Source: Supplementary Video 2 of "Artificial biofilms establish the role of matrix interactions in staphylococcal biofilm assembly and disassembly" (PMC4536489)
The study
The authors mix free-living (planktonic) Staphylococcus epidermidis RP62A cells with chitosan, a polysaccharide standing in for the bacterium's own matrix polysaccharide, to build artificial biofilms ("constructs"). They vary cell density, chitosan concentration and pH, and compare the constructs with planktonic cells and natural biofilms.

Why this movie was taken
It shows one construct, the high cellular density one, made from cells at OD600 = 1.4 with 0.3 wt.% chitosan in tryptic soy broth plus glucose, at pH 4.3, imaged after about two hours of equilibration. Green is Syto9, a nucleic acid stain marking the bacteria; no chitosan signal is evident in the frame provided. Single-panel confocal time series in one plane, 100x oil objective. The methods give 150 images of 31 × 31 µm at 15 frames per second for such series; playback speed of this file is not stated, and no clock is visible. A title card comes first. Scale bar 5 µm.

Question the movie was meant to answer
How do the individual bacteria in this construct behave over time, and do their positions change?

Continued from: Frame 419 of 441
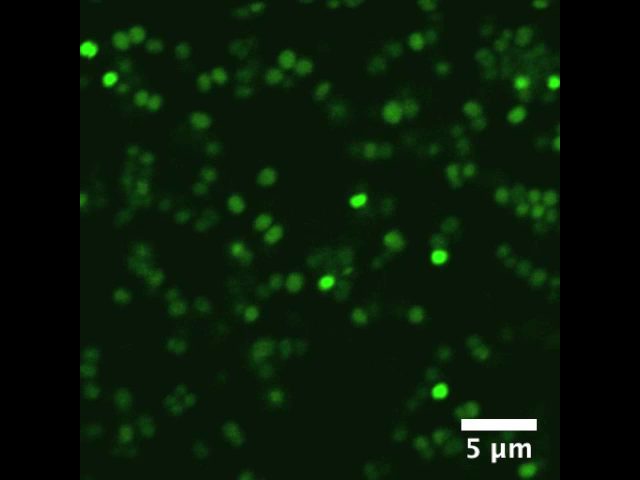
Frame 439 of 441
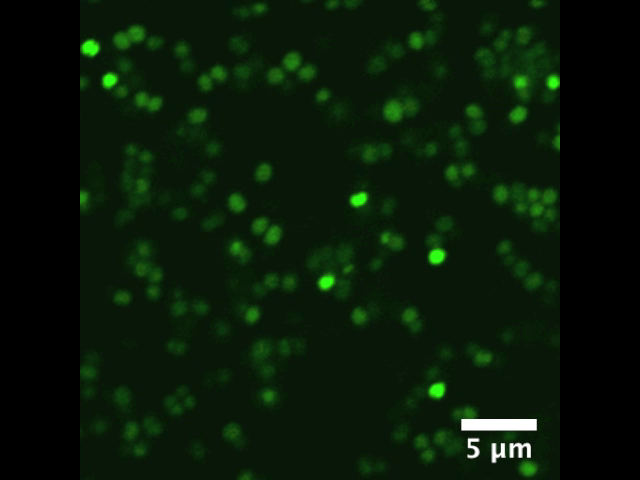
The cocci are still tumbling as small linked units to the end, and two more apparently single cells turn out to have partners. In the central group, the second lobe resolves into a distinct coccus beside the first, and another coccus toward the lower right gains a dim neighbour below it. Division takes tens of minutes, so these are probably existing partners tilting into the optical section.

The row of about five turns a further 10–15° with order and length kept, while the adjacent large cluster barely shifts. One coccus in the lower centre dims, then largely recovers about 0.5 µm away, which fits a vertical excursion rather than lysis.

Overall, positions do change, but by local, uncoordinated thermal motion. It is slower than that of chitosan-free cells in the companion planktonic movie, which are often paired as well, so grouping alone does not explain the slowing. It far exceeds the motion in the companion arrested construct at pH 7.3, whose cells stay in place. That fits groups suspended in dissolved chitosan rather than a stiff gel. What links the groups (shared wall, PNAG or chitosan bridges) and whether loose tethers or the coverslip restrain the stillest cells remain unresolved.

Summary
Round, non-flagellated *S. epidermidis* cells move here by thermal agitation. At pH 4.3 most chitosan amines should be protonated, keeping the polymer dissolved but able to bind cell walls. From frame 121, cocci appear as singles, pairs, clumps and a large cluster separated by open medium. If 150 images fill the frames to 439, this spans about 10 s, too short for growth.

Pairs swing and tilt without separating, and a row of about five, clear by 326, turns as a unit. Cells fade and reappear as they cross the optical section.

Comparing 121 with 439 shows very unequal mobility. Among about a hundred cells followed for most of the movie, the median net shift is about 0.3 µm; nearly half end under 0.3 µm away, while about 8% move more than 1 µm. Many tracks level off instead of spreading steadily, and a few cells are nearly as still as in the arrested construct. Uniform viscous drag is therefore not enough: part of the population is probably tethered, caged or surface-bound.

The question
Positions do change, but unequally. Between 121 and 439, the pair left of centre moves about 0.7 µm and turns roughly 30°, and an intensely stained coccus to its left wanders over 1 µm by 326, then comes slightly back. Other cells enter or leave the plane (241, 326). Directions differ, so flow is not the cause. The large cluster wobbles by up to about 0.3 µm, and several singles and pairs stay nearly in place.

The companion movies set the scale. Chitosan-free planktonic cells have squared displacements at least about fourfold larger; a sparse construct with 0.05% chitosan at pH 4.4 moves about as fast as those. In the pH 7.3 construct, which also has 0.3% chitosan, net shifts are only about 0.03 µm. So this construct is mobile but slowed, plausibly by its more concentrated dissolved chitosan, though its cell density differs too. How restraint is shared between drag and tethers stays open: playback timing is unstated, vertical motion is untracked and chitosan is unseen.

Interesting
1. Restrained and mobile cocci of similar size coexist. This could reflect patchy chitosan links, residual PNAG or attachment to the coverslip; a minority of cells also seem to stay put in the planktonic movie, which keeps the glass in play. I am fairly confident of the difference, not its cause. Track cells in 3D over longer times at several heights above the glass, with labelled chitosan and a PNAG-deficient mutant.

2. A few cocci carry far more Syto9 signal than sharp neighbours, sometimes beside a dim partner (upper left, 121–439). No such extreme outliers appear in the planktonic or arrested constructs. Chitosan far below this 0.3% kills this strain in 18 h culture [PMC5007360], but Syto9 brightness is reported to differ little between live and alcohol-killed *S. aureus* [PMC7494787]. Envelope damage is therefore only a guess, alongside higher nucleic acid content or uneven dye uptake. Add propidium iodide, compare planktonic cells at each pH with and without chitosan, and test regrowth.

3. About five cocci form a row that turns together (326–439), unusual for a clump-forming species. I am fairly sure they are linked, but not by what. Image labelled chitosan and PNAG, and test whether dispersin B, which cuts PNAG, or chitosanase separates them.

